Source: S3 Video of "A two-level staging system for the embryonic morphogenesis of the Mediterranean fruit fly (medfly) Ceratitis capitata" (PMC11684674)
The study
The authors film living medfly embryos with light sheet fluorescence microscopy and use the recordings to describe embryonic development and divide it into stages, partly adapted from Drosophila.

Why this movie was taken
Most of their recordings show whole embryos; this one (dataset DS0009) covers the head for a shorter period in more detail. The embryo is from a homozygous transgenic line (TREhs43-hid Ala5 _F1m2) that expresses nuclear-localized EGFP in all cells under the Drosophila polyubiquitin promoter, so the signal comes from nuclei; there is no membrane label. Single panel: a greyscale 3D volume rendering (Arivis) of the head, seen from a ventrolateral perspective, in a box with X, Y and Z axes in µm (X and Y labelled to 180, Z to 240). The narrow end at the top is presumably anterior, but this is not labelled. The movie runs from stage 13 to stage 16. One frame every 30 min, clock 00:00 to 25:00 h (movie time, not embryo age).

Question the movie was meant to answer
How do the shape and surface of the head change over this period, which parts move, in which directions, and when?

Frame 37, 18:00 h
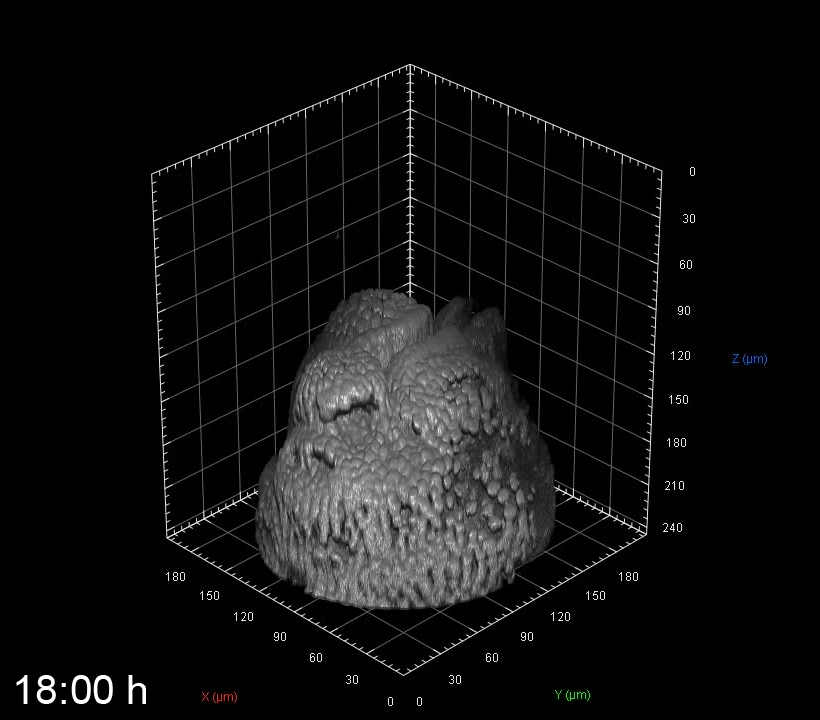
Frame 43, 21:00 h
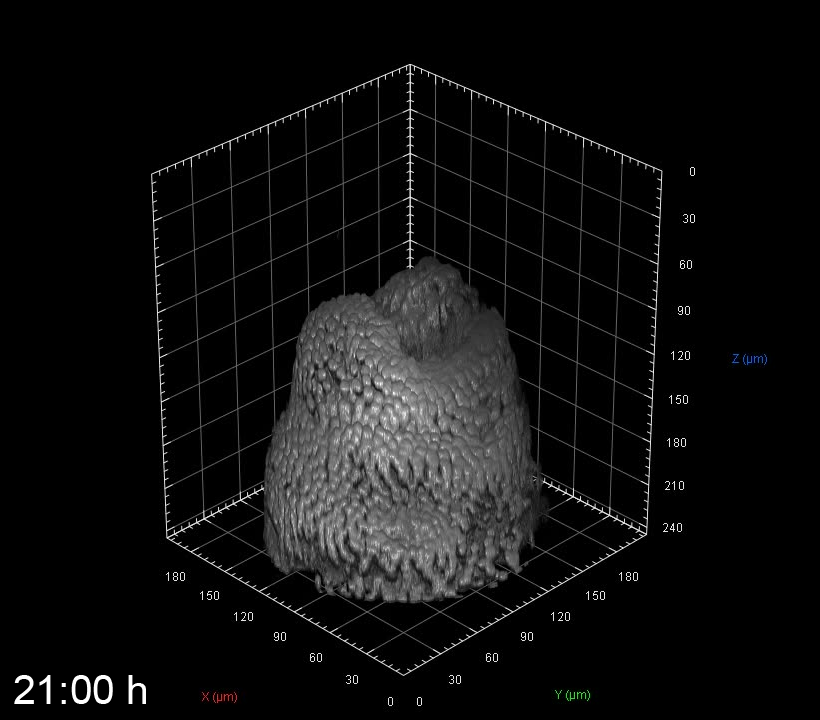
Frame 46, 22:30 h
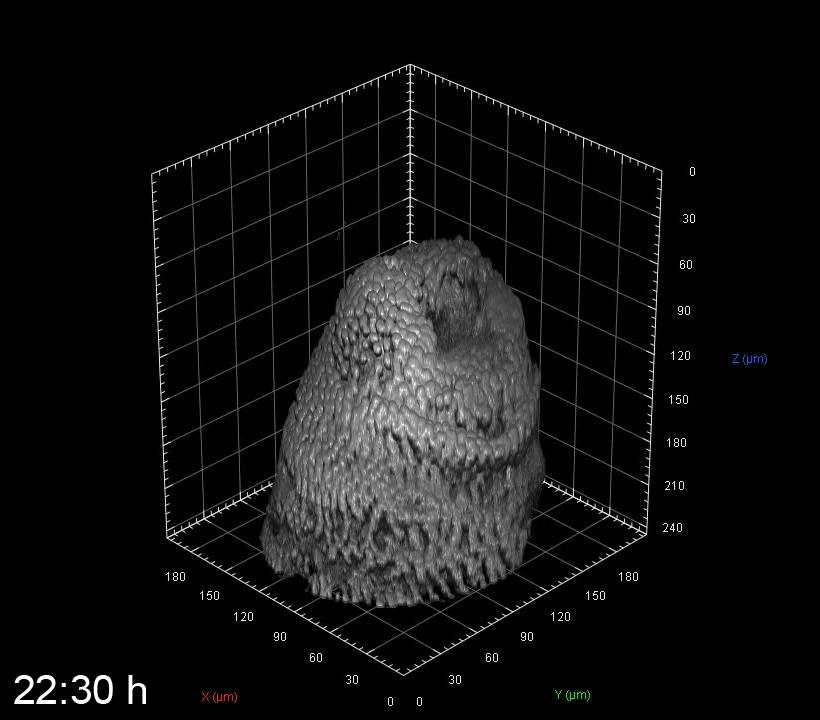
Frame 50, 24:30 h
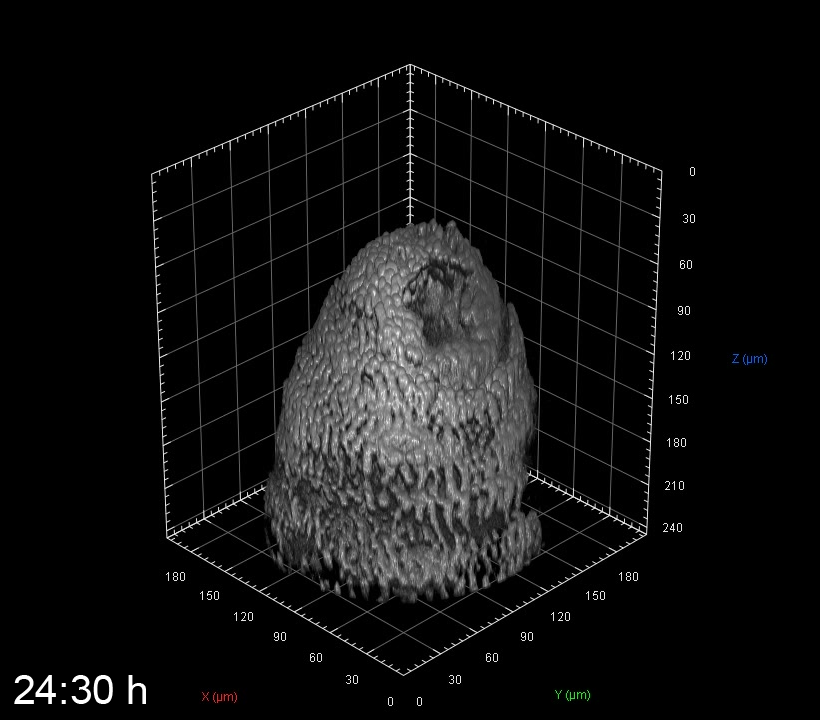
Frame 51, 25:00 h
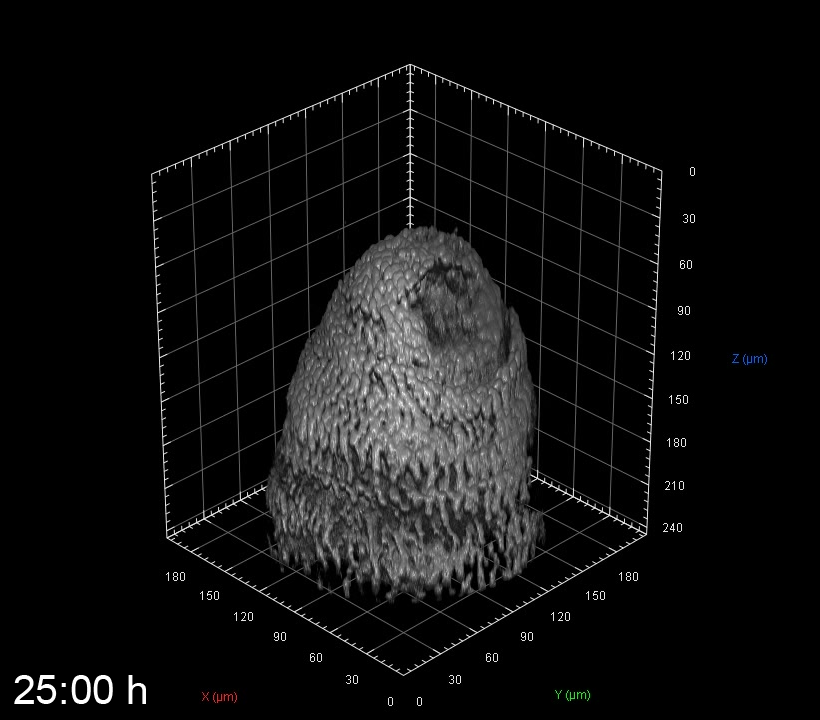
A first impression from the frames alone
A posterior fold replaces the first ventral mouth margin. Frames: the first rim barely moves, while a ridge behind it rises by 22:00 h, advances, shortens the intervening tissue and becomes a lip by 24:00-24:30 h. Its far end stands free, separated by a slit. By 25:00 h the old rim is a recessed slope. Inference: the final ventral margin may come from more posterior, possibly thoracic, tissue that overrides the first rim. The background describes no such two-step margin.

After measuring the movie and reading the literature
Prothorax collar forms behind the fly larva's mouth
In three of three filmed medfly embryos a fold behind the mouth moves forward late in development; in the two that could be followed longer it stays as a step between head tip and first thoracic segment, so it most likely is the front collar of the thorax and does not replace the edge of the mouth.

As the medfly embryo finishes tucking its head inside, the skin of the thorax moves forward around the head. The first reader saw a ridge rise behind the mouth and proposed that it replaces the first ventral margin of the mouth.

What could not be tested comes first: there is no segment marker and no raw optical section of this embryo here, so the ridge's identity is inferred from position, and its cause is untested.

The ridge is real. It is faint at frame 44, clear at 45 and strongest at 46-48; its front edge moves up about 45 px while the lower edge of the mouth pit stays within about 20 px. From frame 49 a dark slit separates its far end from the head. The head also extends and turns, and tracking fails across frames 48-50, so the apparent shortening is partly projection. The ridge does not reach the mouth edge: at frame 51 the pit edge is still visible in front of it. This is one embryo.

A forward-moving ventral step repeats in 2 of 2 other movies. DS0002 runs longer and shows the outcome: the knob becomes a shoulder that lasts about 8 h, with a narrower head tip in front. That is a collar at the base of the head and not a mouth lip.

Which segment is it? In DS0002, aligning notches with the paper's A1 arrow leaves three segments between step and abdomen. In DS0001, the paper's dashed outline of the thoracic epidermis predicts edges at y 120 and 254; notches lie at 117 and 255. Both place the step at the front of the prothorax. Against this, the first thoracic notch and the notch at 117 are shallow, so an error of one segment (labial) remains possible. Thoracic origin is supported by inference; replacement of the mouth margin is not.

The source paper already reports most of this: thoracic epidermis migrates forward to envelop the ventrolateral head, labial buds retract, and Fig 7A draws its front across the base of the head tip. What it does not describe is that the leading region is raised into a crest. Fig 6F stops before the crest appears; Fig 8 and S1 Fig do not show it. I found no open paper describing the crest, but the classic Drosophila accounts could not be read.

Verdict: a repeatable fold (3 of 3 embryos), most likely the ordinary prothoracic collar at the end of head involution.

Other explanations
(1) A posterior fold overrides the first rim and becomes the final mouth margin: about 6%. For: gap shortens, ridge stands proud with a slit (1 of 1 embryo). Against: pit edge still visible at frame 51, ridge stops about 40 px behind it, and head tissue stays exposed in front of the step for about 8 h in DS0002. DS0009 ends at 25:00 h, so later overriding in that embryo is not excluded.
(2) The ridge is the labial segment or labial/T1 fold: about 10%, overlapping with the favoured reading if the boundary is shared. For: weak T1/T2 notch; the labium lies just ahead of T1 (established knowledge). Against: the paper has the fused labial buds retracting from 38:30 h and finished by 44:30 h, and both position tests.
(3) Rendering, lighting or rotation artefact: under 5%. For: head turns and extends in frames 48-50. Against: the step is seen in profile in 2 of 2 independent maximum-projection movies. Rotation may still exaggerate the shortening and slit in DS0009.
(4) Re-emergence of intersegmental grooves at stage 16: compatible with the favoured reading; the paper dates it to 45:00 h, while the DS0002 knob first shows at about 42:30 h (clock).

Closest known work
PMC11684674 (source, opened): same forward migration of thoracic epidermis and the same final front line (Fig 7A). What is left as new is only a detail: the leading region is raised into a crest before it settles. PMC9200851 (data paper for the same recordings, passages opened): DS0009 is a head involution dataset imaged from two directions; no fold in the passages read. PMC4978892 (Drosophila septate junction mutants, passages opened): head involution failure phenotypes only. PMC5359570 (light sheet of Drosophila eye-antenna disc primordium, abstract only): same method and period, different tissue. The classic Drosophila accounts (e.g. the VanHook and Letsou review cited in S4 Table) were not found in the open search and not read.

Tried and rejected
Automatic curvature tracking gave unstable rear-notch positions and jumped to other steps before frame 83 in S2 and 81 in S1; only later front-edge values are used, and S1 steps back at frames 87-88. Block matching of the ridge fails over frames 48-50 (r 0.16-0.36), so no speed is claimed there. The slit detector also responds to what is probably the box grid line in earlier frames. No duplicate frames in the window; frames 1-2 are near-identical (0.71 against 3 or more elsewhere) but outside it. Literature searches gave no paper on a ventral prothoracic fold.

